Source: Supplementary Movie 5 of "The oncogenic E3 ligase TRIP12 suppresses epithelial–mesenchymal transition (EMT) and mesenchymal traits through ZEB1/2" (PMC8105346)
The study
The authors change the level of TRIP12 in MCF10A human breast epithelial cells, by stable shRNA depletion and by expressing extra TRIP12 from the LHCX vector, and test whether this affects epithelial or mesenchymal features, including how cells move.

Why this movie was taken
It is the control of a scratch wound-healing assay. The cells carry a control shRNA (shControl) and the empty LHCX vector. A confluent layer was scratched with a 10 µl pipette tip, washed, and filmed live in serum-free medium with additives. Single panel, greyscale transmitted-light images without a fluorescent marker, 10X magnification. The coloured, numbered circles and lines are an overlay added afterwards: single cells were selected frame by frame in the ImageJ plugin MTrackJ, one colour per cell, fifteen cells per condition. Images were taken every 0.5 h; no clock is printed. Scale bar 100 µm.

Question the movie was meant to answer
How do control cells move after the scratch, in terms of direction, paths, speed, and whether they travel together or singly?

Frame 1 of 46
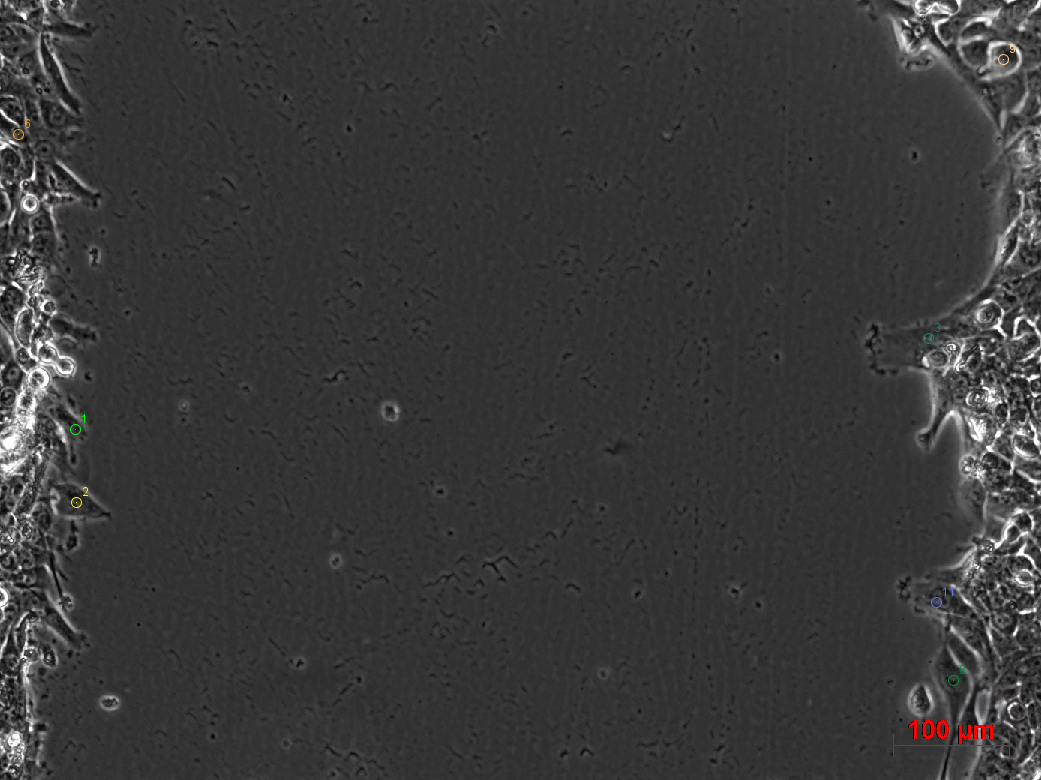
MCF10A cells are non-transformed breast epithelial cells that form a sheet held together by cadherin junctions and anchored to the substrate by integrins. Scratching removes neighbours on one side, and in epithelial sheets generally the freed edge cells then polarise: Rac-driven actin pushes a lamellipodium into the open space, new adhesions give traction, and the cells behind are pulled or follow through their junctions. MCF10A migration usually depends strongly on EGF-type signals, which the medium additives may supply here. With TRIP12 at its normal level, this control will show whether the cells advance straight or wander, how fast, and whether neighbours stay attached.

At this point the wound is fully open, roughly 700 µm across, with two facing margins and no attached cells between them, only scattered remnants. The edge has already begun to respond: cell 2 extends a pointed, triangular front, and on the opposite margin cells 3 and 11 spread broad, thin protrusions with ragged tips, still joined to the sheet behind. Slender spindle-shaped cells also project from both edges. Rounded, refractile cells along the margin were probably damaged or loosened by the tip. One frame cannot show speed or whether these leaders will detach.

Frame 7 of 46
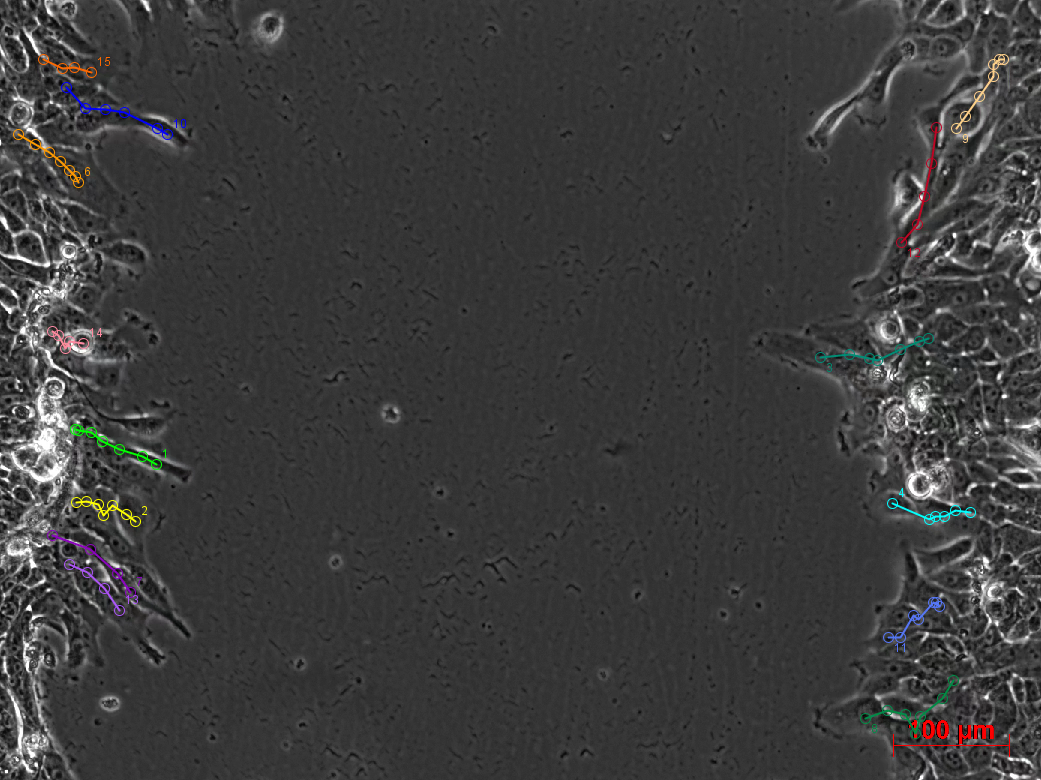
The control cells have moved from first protrusion to sustained migration on both margins, and most are heading into the wound. Over these 3 h cell 3 gains about 90 µm (roughly 30 µm/h). Its front reaches out first, then slows while its body catches up: probably the usual cycle of actin-driven extension, adhesion and actomyosin contraction.

Cell 6, which began behind the margin, moves steadily in nearly the same direction as its neighbours, and cell 9 sets off after a delay. Cells behind cell 3 keep joined borders as they spread and advance, so these leaders travel with the sheet, which suggests that junctions persist and transmit pull or guidance. Paths are fairly straight but uneven in speed: cell 1 barely moves before accelerating, and cell 14, whose body rounds up at the margin, lags at about half the speed of cell 3.

Cell 12, a spindle-shaped cell that starts near cell 9, instead runs along its margin for about 100 µm in 2 h, then meets the sheet, so single-cell-like movement also occurs.

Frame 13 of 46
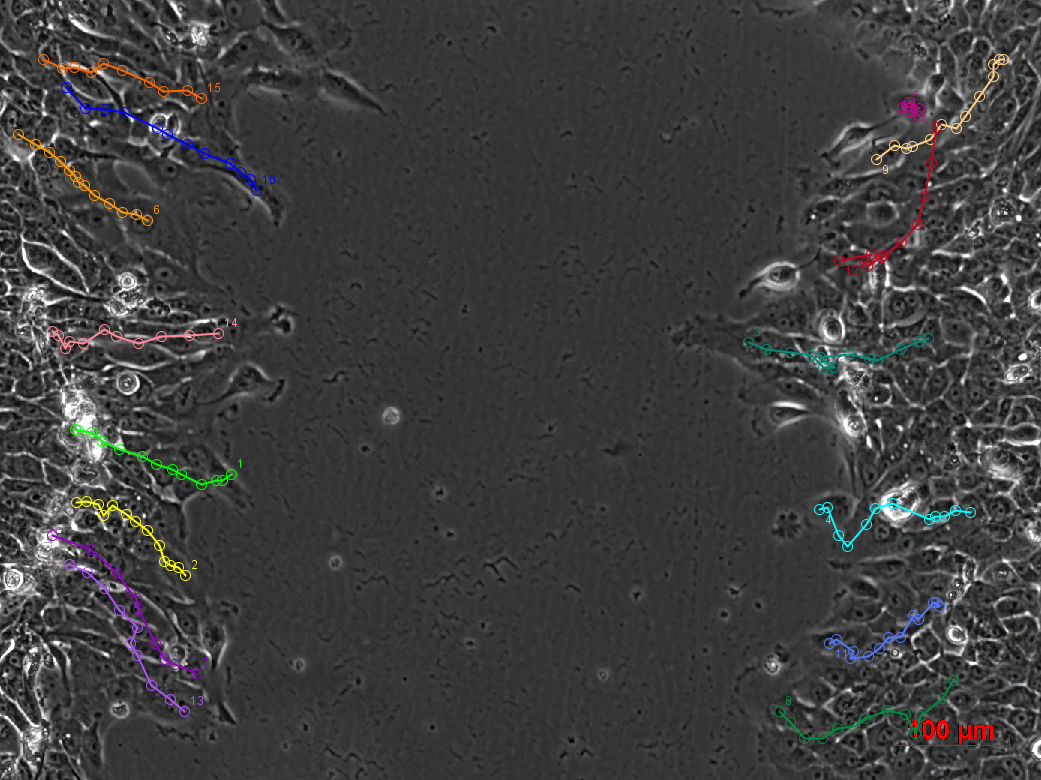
Both margins are now advancing as sheets, with single-cell behaviour mostly at their fronts, and the gap has narrowed to very roughly 450 µm. Cell 6, behind the edge, covers about 70 µm in 3 h, and neighbouring cells 7 and 13 take nearly parallel oblique paths. With cobblestone borders filling in behind them, this suggests that junctions still coordinate direction.

Speed remains intermittent. Cell 3 pauses, then its body advances about 60 µm in the last 1.5–2 h, while cell 1 slows and swaps its slender front for a broader shape. Cell 14 stays rounded until about 4 h, then spreads and accelerates to about 50 µm/h. It had been round for over 2 h and no cleavage is visible, so slow re-adhesion fits better than division.

Cell 12, the spindle cell that ran along its margin, pauses in the sheet, then turns into the wound, so its solitary behaviour was temporary. Ahead of cell 15, a rounded cell spreads into a spindle and moves onward, probably by regaining integrin adhesion. Behind cell 10, a cell rounds up and pinches into a pair within half an hour, a division inside the advancing sheet.

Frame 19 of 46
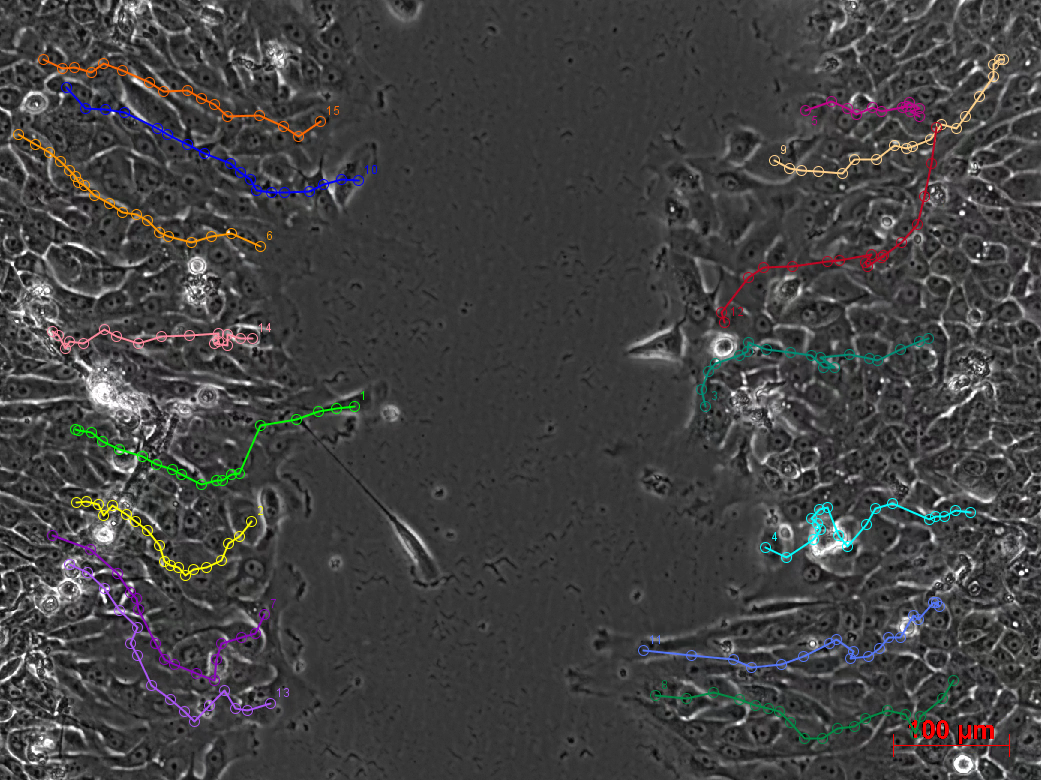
The control sheets are steering collectively while still closing the wound, now very roughly 300 µm wide. On one margin, cells 2, 7 and 13 had been drifting obliquely along the edge; all three swing the other way within about half an hour, near 6–6.5 h, and cells behind them lose their sideways drift over the same period. Cell 6, behind the edge, also straightens and covers about 100 µm in 3 h. A shared turn suggests neighbours pass on direction, probably by junctional pulling. Cell 1 turns too, although its one abrupt step of about 45 µm could be a tracking switch.

Opposite, cells 8 and 11 elongate side by side into a finger-like front, with cell 11 gaining about 160 µm. Cell 3 bends along the margin, perhaps into the neighbouring recess, and cell 14 mostly stalls.

One leader ahead of cell 1 breaks away, its front covering roughly 100 µm in the last hour. A thin tail still trails toward the sheet, consistent with slow rear release. A spindle cell near cell 3 instead reaches out, retracts and broadens beside the edge.

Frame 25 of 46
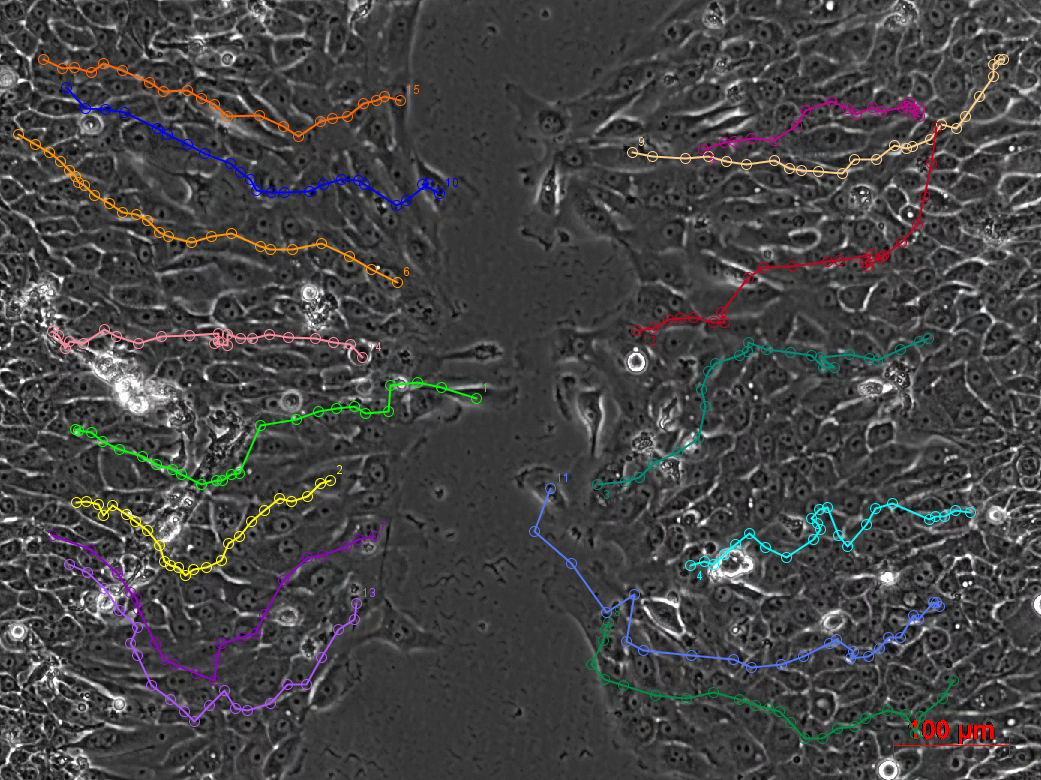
The control sheets stay coordinated and have cut the wound to about 110 µm on average, from roughly 40 µm where fronts are closest to about 220 µm at the widest end, while the most exposed leaders move more freely. Cell 6, deep in the sheet, and cell 9 opposite each advance about 120 µm in 3 h (40 µm/h), faster than before. Cells 2, 7 and 13 at first keep the oblique heading from their shared turn, which strengthens the idea that neighbours share direction, probably through junctions. Cell 14 resumes steady movement, so its stall was only a pause.

The paired front of cells 8 and 11 does not last: cell 8 bends along the margin, while cell 11 separates, runs at up to about 100 µm/h, then turns back beside the edge. Part of its path may include a tracking switch.

The breakaway leader turns along the wound and leaves the field, still trailing a tail some 200 µm long, so its rear probably releases poorly. Near cell 1, slender cells now approach the opposite margin without clear contact.

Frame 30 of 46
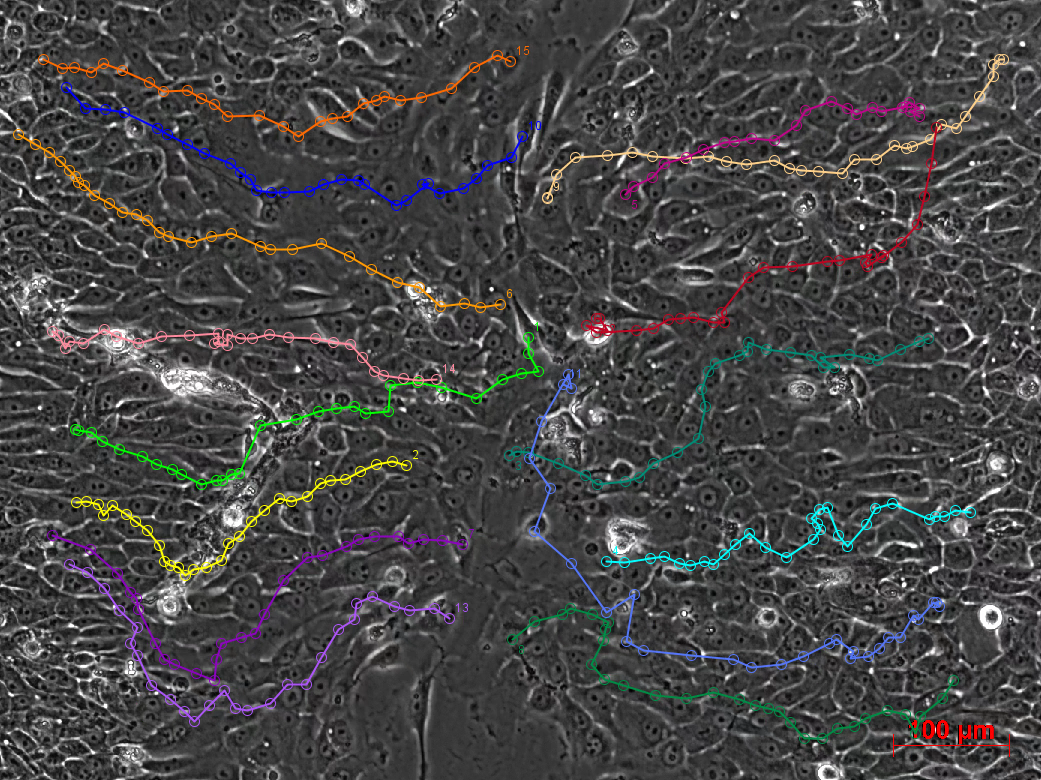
The two control sheets are now meeting. First contacts form from about 13 h in the upper and middle wound, leaving open gaps mainly at the two ends, the larger still roughly 80–110 µm wide and crossed by a slender cell.

Leaders change behaviour where they meet opposing cells. Cell 1 stops crossing and turns along the seam, cells 10 and 9 turn along it in opposite directions, and cell 12 stalls. This fits contact inhibition of locomotion, in which touch suppresses the forward lamellipodium; new cadherin junctions may follow, but transmitted light cannot show them. Cell 11 runs along the seam, then nearly stops, ending its solitary phase.

Followers have barely slowed: cell 6 still covers about 90 µm in 2.5 h, and cells well behind both fronts keep moving toward the seam at about 20 µm/h. Beside the remaining gap, cell 8 turns back into open space, while cells 7 and 13 together straighten toward it, supporting shared steering.

Near cell 13, one cell rounds up and within half an hour becomes an attached pair, most likely a division, so proliferation adds cells while migration does most of the closing.

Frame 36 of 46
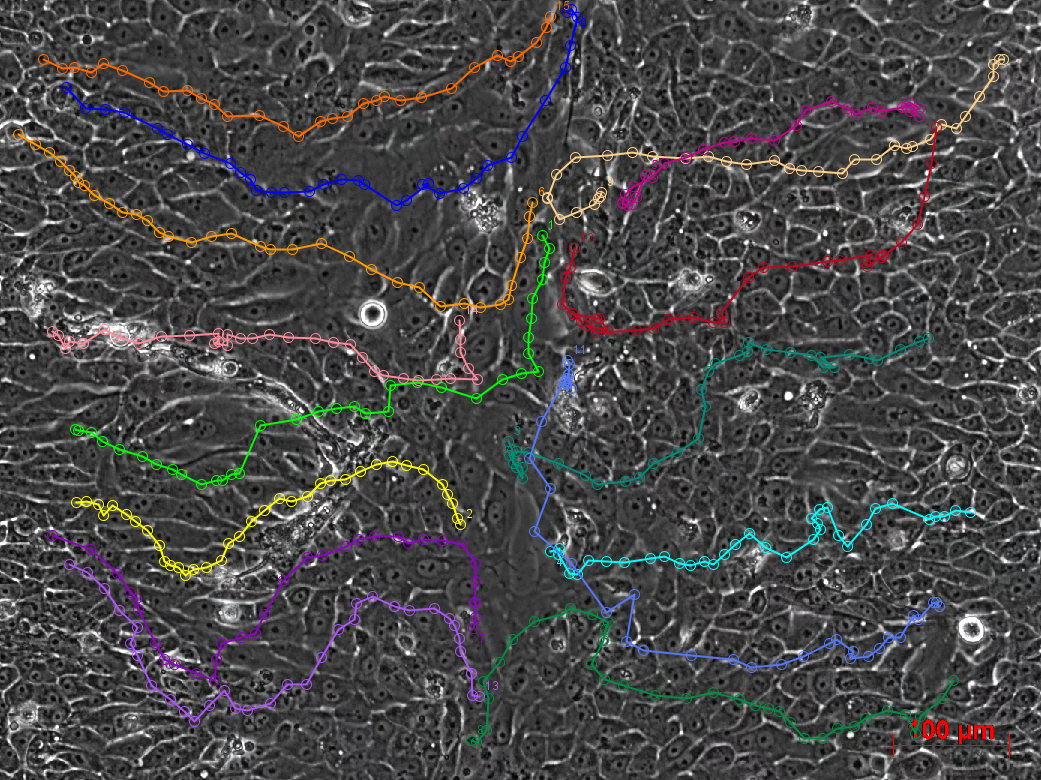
The control sheets have sealed the wound, the last large gap filling with joined cells by about 16.5 h, and cells near the seam have changed from advancing across it to flowing along it. In the upper half, cells 6, 1 and 14 on one side and cell 12 on the other all turn the same way within about 2 h; cells 6 and 1 cover about 90 µm each in 3 h, and cells 10 and 15 run the same way to the edge of the field. In the lower half, cells 2, 7, 13 and 8 turn the opposite way, into the last gap. Contact probably blocks forward protrusion, while free space and pulling through neighbours redirects it. The upper flow is fastest, 25–30 µm/h, after open space there has gone from view, so any pull on it came from beyond the field or from moving neighbours. The parallel motion of cells 1 and 12 hints at coupling across the seam.

The whole sheet is also braking, from about 20 to 12 µm/h: cells 3 and 11 barely move and cell 9 curls back into its own sheet. A smooth strip in the lower seam may be spread lamella or a residual gap.

Beside cell 14, an elongated cell rounds up within an hour, probably entering mitosis.

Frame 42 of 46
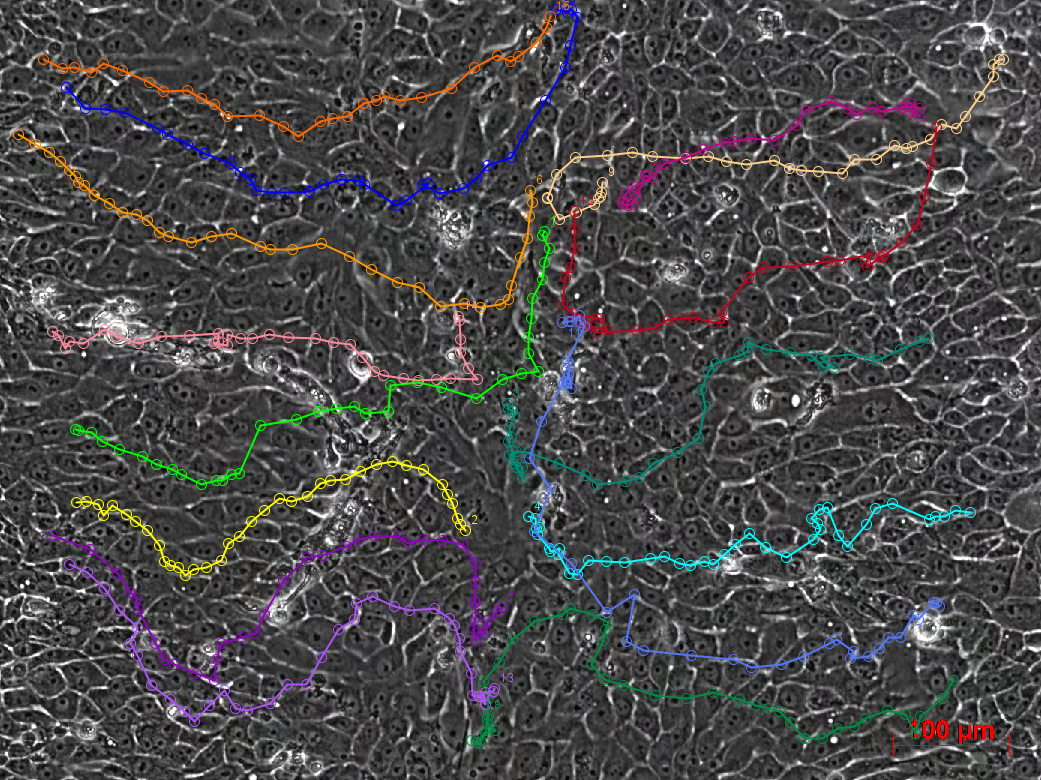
The control epithelium has closed and is settling from directed migration into local rearrangement. Across the sheet, movement falls from about 12 to 7 µm/h over these 3 h, under a third of the speed during closure. The tracks of cells 1, 2, 6 and 14 end at about 18 h, so this slowing rests on the tissue around them. With no free edge left, contact probably removes the cue for sustained lamellipodia, and crowding and new junctions hold cells in place.

Flow along the seam fades over about 2 h. Cell 12 still runs about 30 µm in the first half of that hour and the next before its track ends too, and cell 11 makes one similar step and then hovers. Cells 3 and 4, from the same original margin, creep on in a shared direction by about 35 µm each. Where the last large gap was, cell 8 reverses, cell 7 veers toward the seam and cell 13 hovers, so the pull of open space has gone.

The smooth strip is narrowing as cell borders and nuclei become clearer there, which favours spread cells over a gap. The cell that rounded near cell 14 splits within half an hour and two daughters flatten, confirming mitosis.

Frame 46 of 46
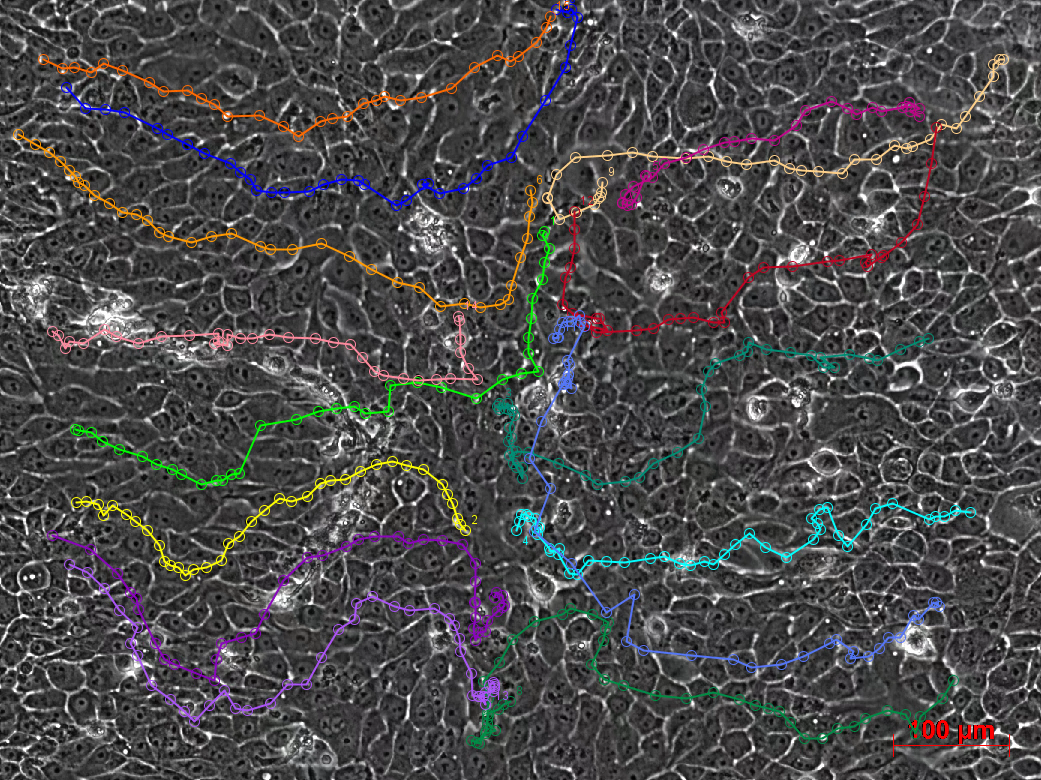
The control epithelium is now a continuous sheet that rearranges locally and no longer migrates as a whole. Movement across the sheet is down to about 5 µm/h, roughly a fifth of the speed during closure. Over 2 h, the cells still being followed along the seam (3, 4, 7, 8, 11 and 13) mostly circle or hover within about 10–20 µm, as expected once contact and crowding on all sides suppress persistent protrusion. The smooth strip has filled with outlined, nucleated cells, supporting spread cells rather than a gap.

Scattered cells round up within the sheet, probably entering mitosis, though extrusion is possible. A far larger refractile body, about 50 µm wide, rises well behind cell 4 where a large flat cell lay, then flattens within 1.5 h. A second, about 40 µm wide, appears at the field's edge and subsides over the same period. A fluid blister beneath the sheet or contracting giant cells could explain them; two at once may favour a shared cause such as fluid pressure.

Overall, control cells closed the wound largely collectively, with fairly directed, intermittent movement and only brief solitary excursions.

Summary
The MCF10A sheet responds to lost neighbours by sending protrusive cells into free space while the cells behind stay joined and follow, and it stops when free edge runs out. At 0 h the gap was about 700 µm wide, with ragged protrusions already out. Both sheets then advanced at a nearly even rate, about 25 µm/h per margin, leaving roughly 430 µm at 6 h, 280 µm at 9 h and 110 µm on average at 12 h (about 40–220 µm along its length). One cell (12) crawled alone along its margin early, and a few leaders broke away, mostly between about 8 and 14 h.

First contacts formed at about 13 h. Leaders there stalled or turned along the seam, consistent with contact inhibition of locomotion, while followers kept moving. The last large gap was sealed by about 16.5 h. Movement across the whole sheet fell from about 25 µm/h at 12 h to 12 at 17.5 h and 5 at 22 h, when a cobblestone sheet covered the field. Actin-driven protrusion, integrin traction and cadherin coupling are the probable machinery, but transmitted light shows only their outcome.

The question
The control cells moved mainly as a sheet, directed into the wound; late in closure, even cells well behind the fronts advanced at 20–25 µm/h. Over the first 12 h, cells 2, 4, 6, 9, 14 and 15 made roughly 18–29 µm/h net, with pauses and faster bursts. Paths ranged from nearly straight (6, 15) to curved (2, 7, 13), with sharp turns near the seam. Neighbours often shared headings and stayed joined; solitary excursions, such as those of cells 11 and 12, were few.

The movie answers this clearly for direction and paths (frames 13, 25, 36), and partly for speed and cohesion, because tracks contain possible switches (cells 1, 11), nine of fifteen end at about 18 h, and junctions are unlabelled. Without the TRIP12-altered cells, it cannot show what TRIP12 does.

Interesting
1. Cells 2, 7 and 13 reversed their oblique drift within about half an hour of each other, near 6–6.5 h, before touching the opposite sheet; cells behind them straightened at the same time without reversing. Junctional force or a shared paracrine cue could steer them. In other epithelia, followers pull on leaders (PMC6110746). The turn is clear, the cause uncertain. Traction microscopy with E-cadherin or α-catenin depletion would test this.

2. At closure (14.5–17.5 h), upper cells flowed one way along the seam and tracked lower cells the other, toward the two ends. Blocked protrusion plus pull from open ends could explain it, but the upper flow was fastest after open space there had gone from view. I am fairly sure of the pattern, less of the mechanism. Velocity mapping over a wider field with a Rac activity sensor, in wounds of different gap shapes, would test it.

3. Some cells rounded up and became pairs despite serum-free medium, at about 6, 13.5 and 18 h, so proliferation may add to closure. I am confident about these individual divisions but not their contribution. A histone marker with nuclear counts, and closure with a cell-cycle inhibitor, would measure it.

